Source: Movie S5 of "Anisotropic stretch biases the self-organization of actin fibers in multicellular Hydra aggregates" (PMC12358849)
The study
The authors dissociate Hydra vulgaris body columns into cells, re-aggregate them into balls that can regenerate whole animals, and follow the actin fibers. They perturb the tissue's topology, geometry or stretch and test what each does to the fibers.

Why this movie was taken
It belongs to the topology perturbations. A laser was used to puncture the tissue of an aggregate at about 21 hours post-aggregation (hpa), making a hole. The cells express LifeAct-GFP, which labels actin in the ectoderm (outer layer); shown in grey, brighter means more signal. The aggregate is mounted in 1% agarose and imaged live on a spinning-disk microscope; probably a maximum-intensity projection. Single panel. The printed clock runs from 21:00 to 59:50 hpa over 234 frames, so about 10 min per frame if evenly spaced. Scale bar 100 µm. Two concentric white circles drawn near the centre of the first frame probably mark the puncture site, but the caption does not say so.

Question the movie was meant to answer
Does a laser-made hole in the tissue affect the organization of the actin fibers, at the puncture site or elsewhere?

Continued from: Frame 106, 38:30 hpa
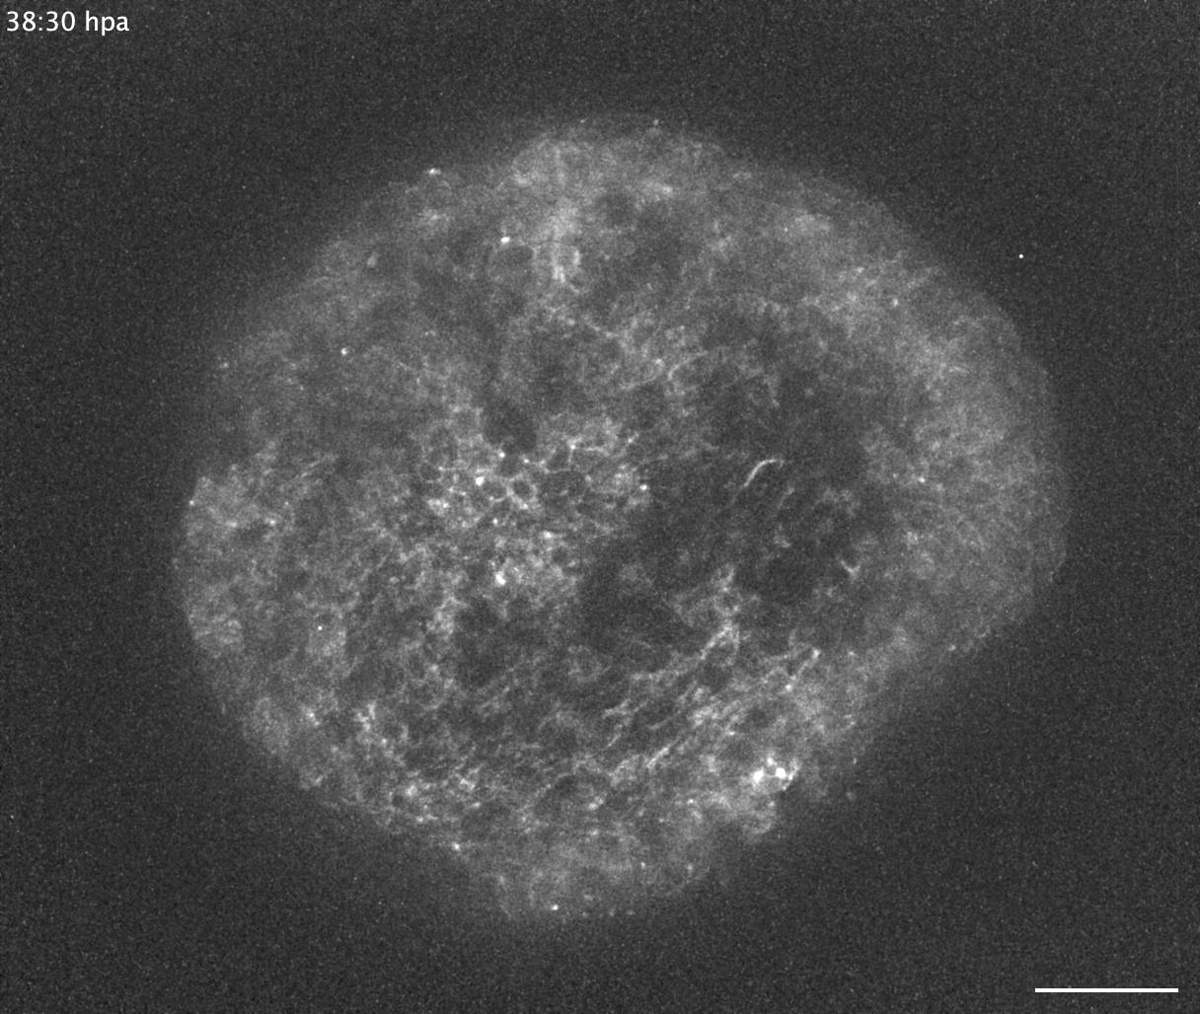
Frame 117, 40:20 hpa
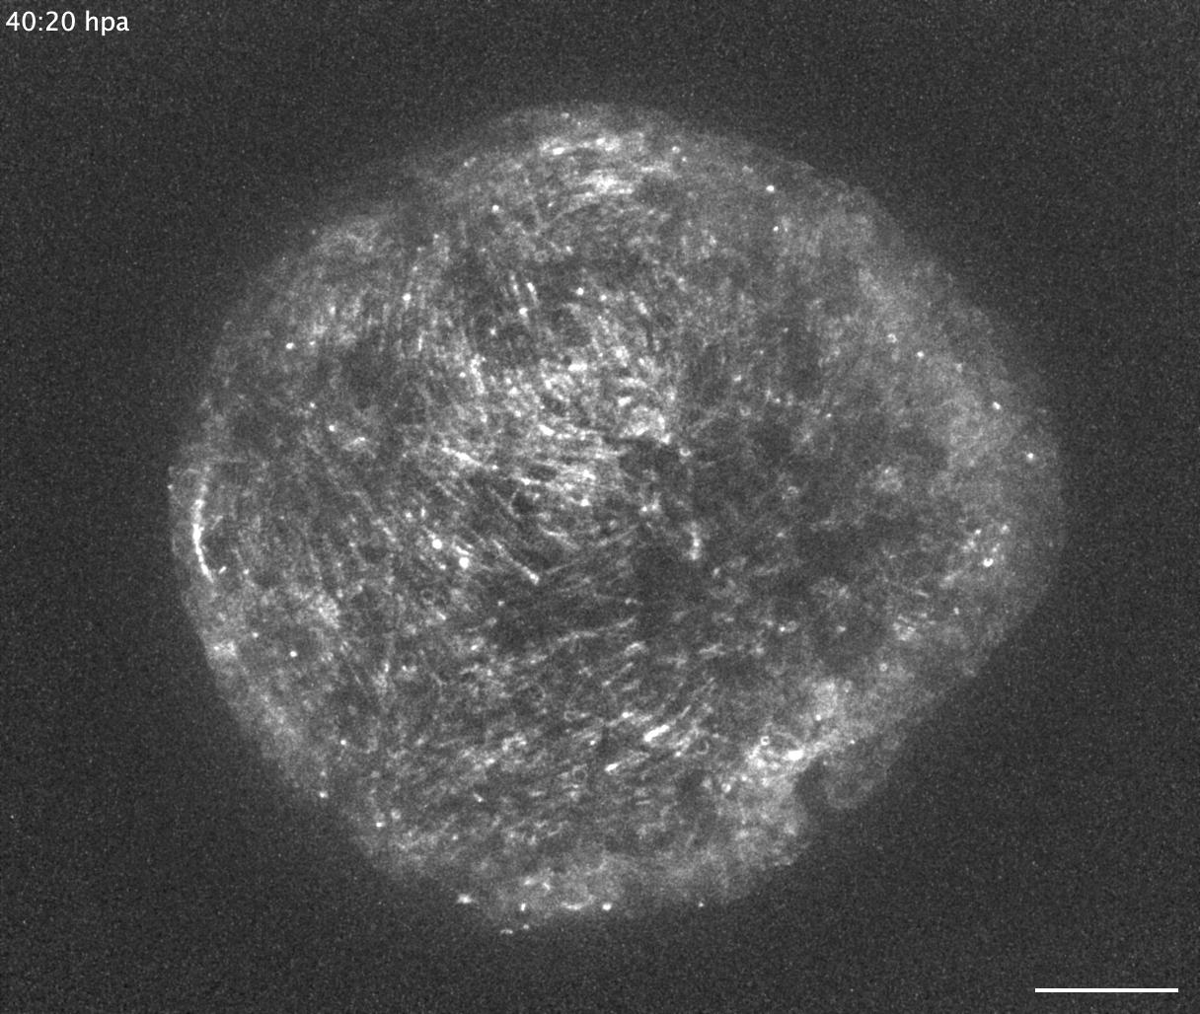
The ectoderm is recovering its fiber order after the deflation, too fast for myonemes to have been built from scratch. Where honeycomb outlines dominated, short strands were visible by 38:50 and parallel sets by about 39:20, then lengthened and sharpened. The fibers probably survived and became visible again as slack tissue was retensioned or the basal layer returned to focus, though local regrowth could contribute.

The strands now run steeply above the centre, obliquely to its left and side to side below it, so several sets again point toward the edge of the fiber-poor area. That fits an aster-like arrangement, but its far side still lacks clear fibers and the pattern is incomplete.

The aggregate has regained only a few percent in area over nearly two hours, which favors rupture and fluid loss over a transient contraction alone. The marginal notch persists as a narrow cleft, a possible leak or just a fold. Nothing ties this recovery to the laser wound.

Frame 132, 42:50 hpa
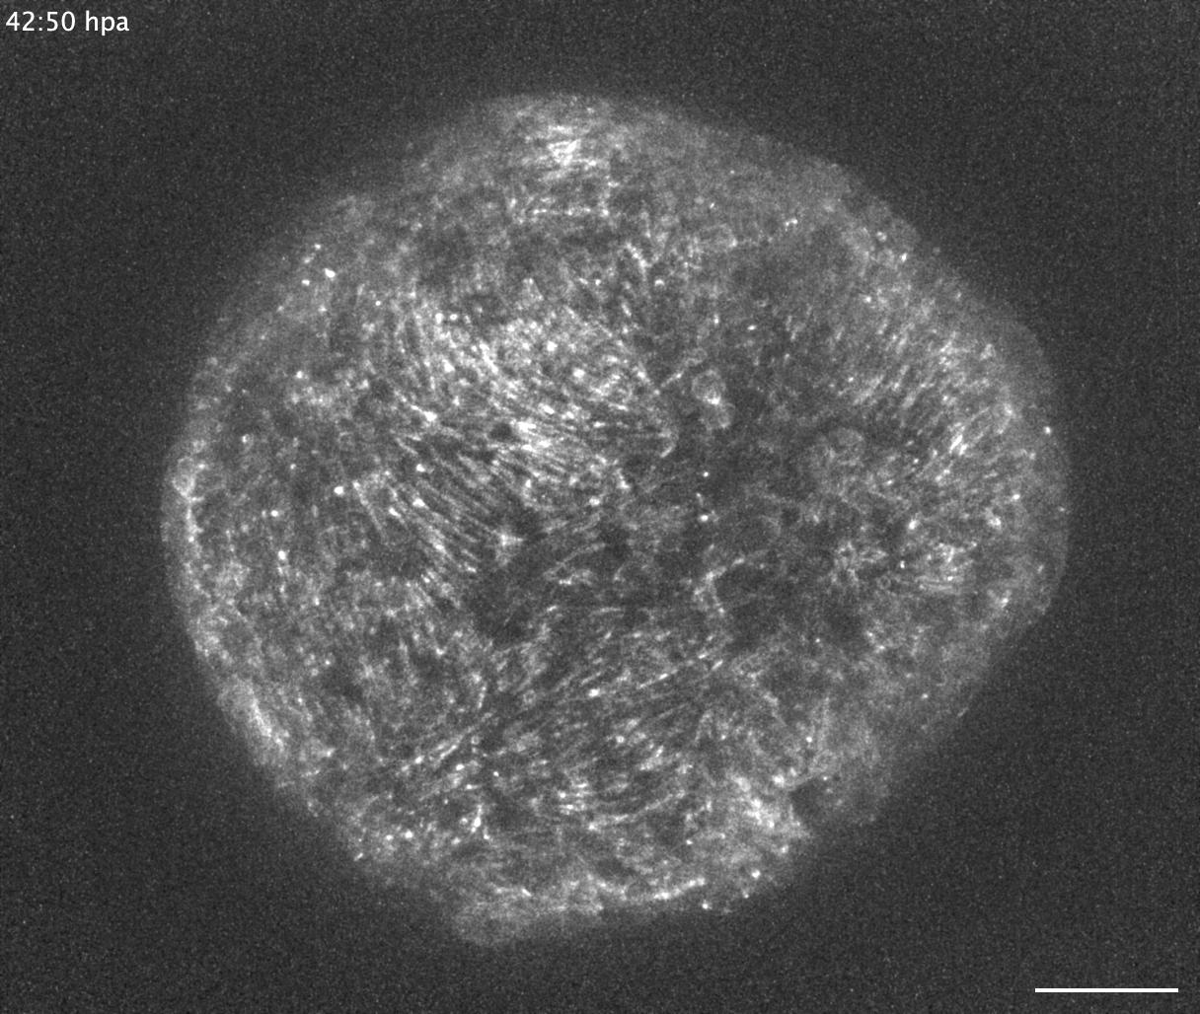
The ectoderm is rebuilding a broader myoneme array, now including the far side of the fiber-poor area, where short parallel strands first showed by 41:10 and have sharpened since. Many point inward, as do those above and to the left, so the aster reading gains support there. Lower down on the left, the fibers below run obliquely and meet the left-hand set at a steep angle, while strands above bend away. Three families meeting around a sparse gap suggest a second, threefold defect of charge minus one half, which an incomplete aster nearby does not exclude. The core keeps sparse mesh and a few isolated strands.

At 41:00 the strands blurred into mesh and a focus brightened beside the notch, yet parallel fibers were back by 41:20. The aggregate did not deflate, so blurred or honeycombed fibers do not by themselves signal fluid loss: a brief contraction or a shift in imaged depth could produce them alone.

Rounded, actin-outlined cells appear over the fiber-poor area, perhaps dividing or being shed. The aggregate gained about 6% in area, consistent with slow refilling. Still, nothing connects this pattern to the puncture.

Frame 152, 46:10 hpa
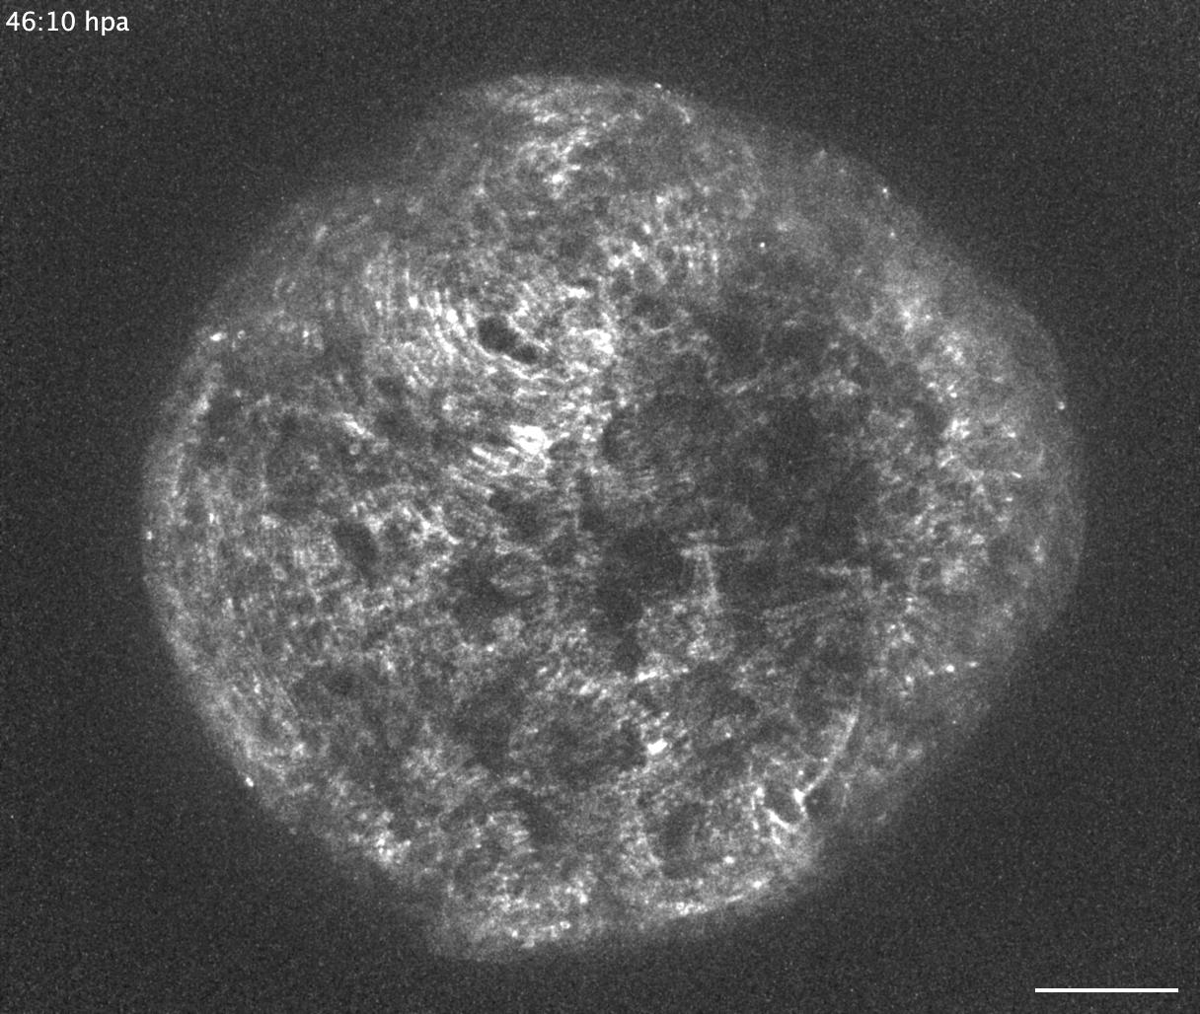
The ectodermal myonemes extended their array over about three hours, interrupted once, before it abruptly became hard to resolve. At 43:30–43:40 the strands dissolved into mesh, the dense patch compacted and the fiber-poor area widened, yet long fibers were back by 43:50 and the shell did not collapse. By 45:00–45:40, long parallel fibers pointed toward the core from above, left and the far side, and new strands crossed its lower part. This was the clearest aster-like pattern yet, though its center stayed too sparse to settle its charge. Lower left, the three families still met around a separate gap, so the minus-one-half reading also strengthened. Single bright, rounded cells came and went, perhaps dividing or being shed.

From 46:00 the strands frayed, and by 46:10 most had given way to mesh. The fiber-poor area roughly doubled within twenty minutes while the upper-left fibers crowded together, and LifeAct-GFP marked a sharp line along the marginal cleft. Contraction that compresses the fibered tissue and stretches the gap explains this better than disassembly, though a shift in imaged depth may add to it. The shell did not deflate: it gained about 6–7% in area overall.

Similar loss preceded the 38:30 collapse, but it was followed by recovery at 41:00 and 43:30.

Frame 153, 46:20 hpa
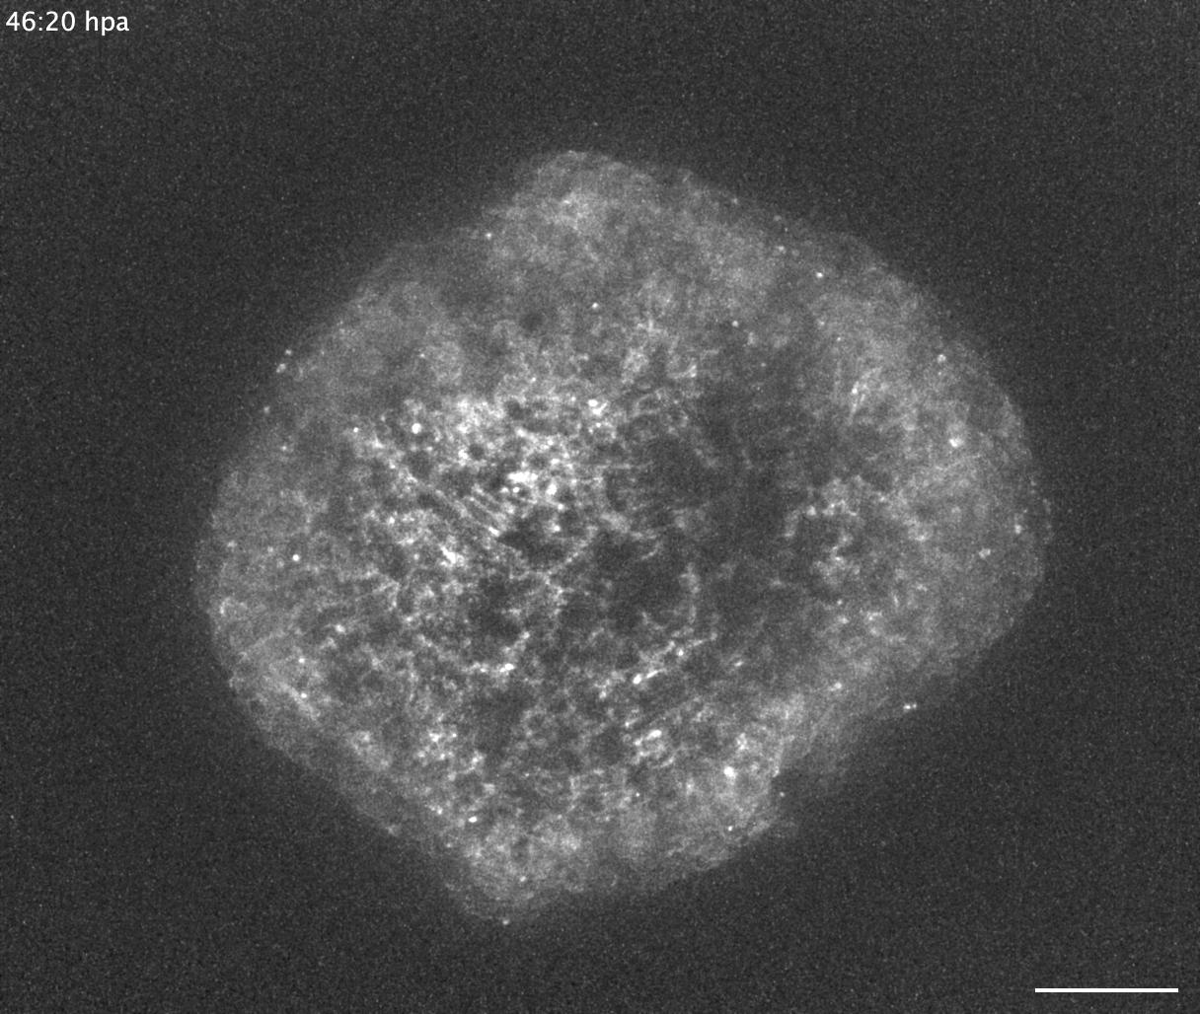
The shell has deflated a second time, probably by rupturing again and losing cavity fluid. Within ten minutes it shrank from about 660 × 620 to 595 × 545 µm, losing about 26% of its projected area after nearly eight hours of net swelling. It failed at a projected area about 8–9% smaller than before the first spontaneous collapse, which argues against one fixed size threshold.

Fibers became hard to resolve and the fiber-poor area stretched before each collapse, so myoneme contraction may have raised the tension and triggered failure, as in other regenerating Hydra spheroids (PMC11925399). The similar losses at 41:00 and 43:30, in a smaller shell, caused none, so both filling and contraction may be needed.

The upper margin drew in most and the outline became angular, as expected of slack tissue. A notch remains near the cleft, but its sharp LifeAct-GFP line is gone; no opening is visible. Short oblique strands survive left of the fiber-poor area, while the upper ectoderm shows only haze and mesh. That probably reflects slack or defocused tissue, not sudden myoneme disassembly. The collapse came too late to be attributed directly to the puncture, and an unpunctured aggregate in the same study also lost its fiber pattern and then collapsed within ten minutes.

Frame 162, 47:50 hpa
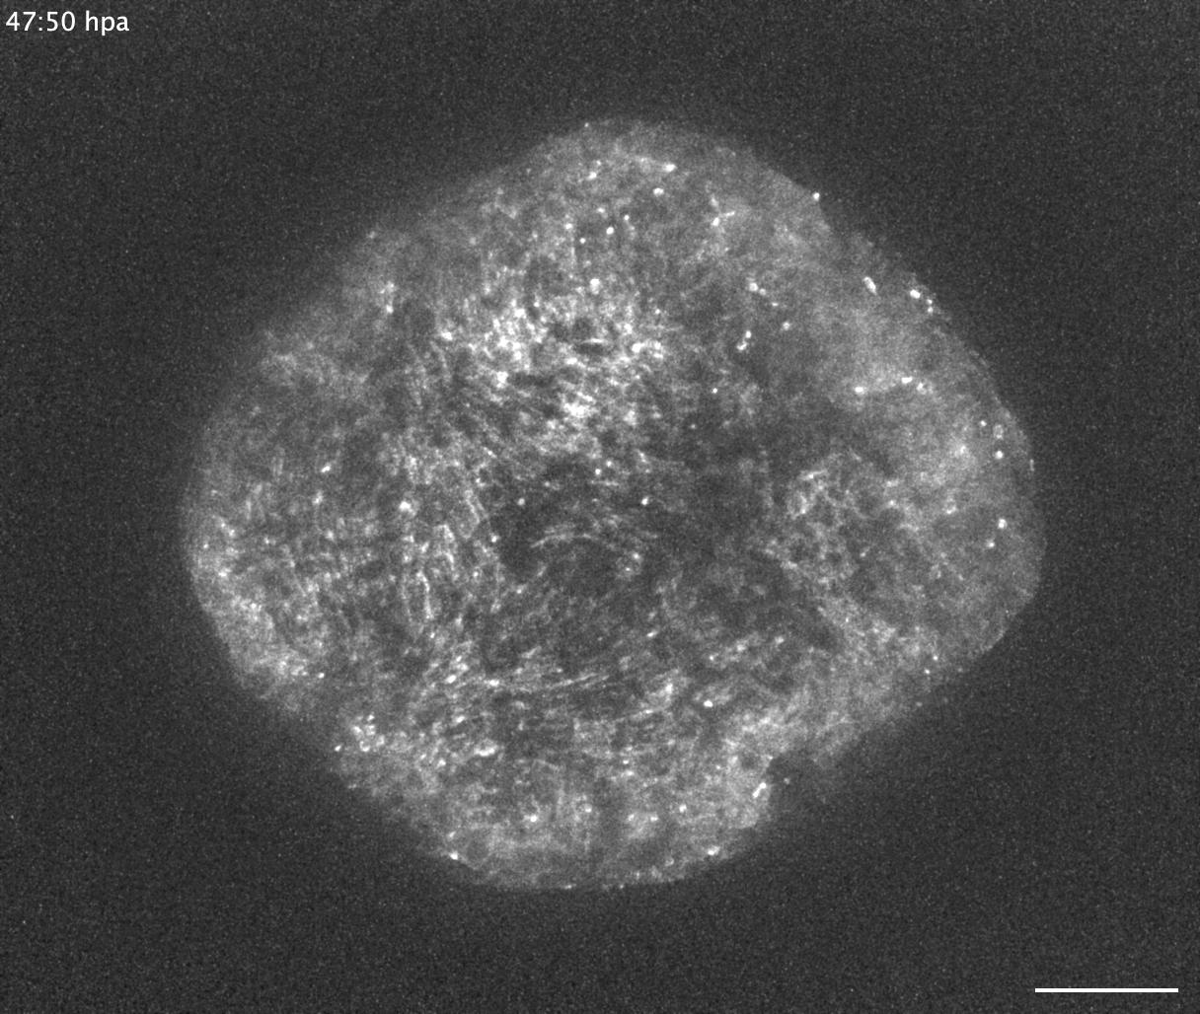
The ectodermal myonemes are becoming visible again within an hour and a half of the collapse, again too fast to require rebuilding the array. Parallel strands sharpen by 46:40–47:00, although the aggregate regains almost no area by then. Refilling is therefore not needed to restore visible order; slack tissue may retension by its own contraction, or return to focus.

The order differs from before. The dense actin patch above the fiber-poor core shifts away from it, while steep strands to the left and side-to-side strands below run more around the core than toward it. From about 47:00, short curved strands also appear inside its edge. This weakens the aster reading on those sides, though tissue sliding could tilt existing fibers without remodeling. The steep and side-to-side sets still meet at the lower-left gap, so the minus-one-half pattern there may have survived the collapse.

Many small LifeAct-GFP spots, some ring-like, appear by 46:40–46:50 and then thin out. Similar dots followed the first deflation and a collapse in an unpunctured aggregate, so they probably accompany slack tissue and may be blebs or actin-coated vesicles retrieving apical membrane. That remains a guess, because the unpunctured aggregate also made ring-like spots while inflated. The outline rounds, yet the notch persists, and nothing links this reorganization to the puncture.

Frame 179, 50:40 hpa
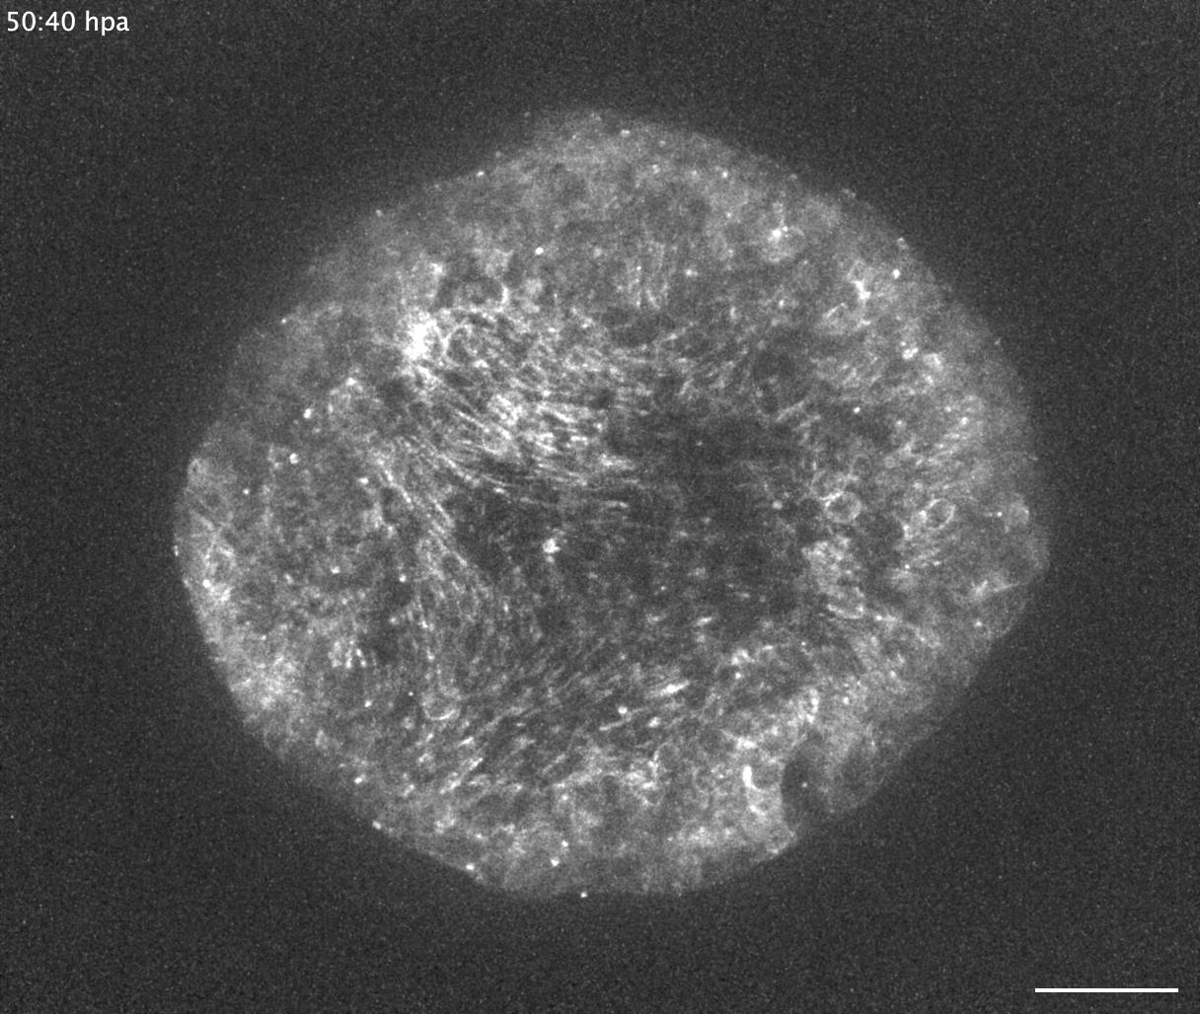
The ectodermal myonemes are lengthening and joining into two curved bundles that part around the fiber-poor core. Above it, mesh around dark cell-sized gaps at 48:50 gives way from about 49:20 to long strands skirting the core's upper edge. The short steep strands to its left merge into a continuous, bending set. Both sets converge on a LifeAct-GFP focus that has brightened since about 48:50, perhaps a local contraction pulling them into line or a small defect. Oblique fibers still run below.

This further weakens the aster reading on these sides. Fibers splitting around the core's lower-left part fit the minus-one-half defect suspected there since before the collapse, but the far side is too mesh-like to define the wider pattern. The curved strands inside the core faded, so they were transient.

The aggregate gained about 6–7% in area while rounding up, consistent with slow refilling. The cleft persists as a darker pit, favoring a fold over a large leak. A few ring-outlined cells, some lasting over an hour, may be dividing or being shed. None of this can be tied to the puncture.

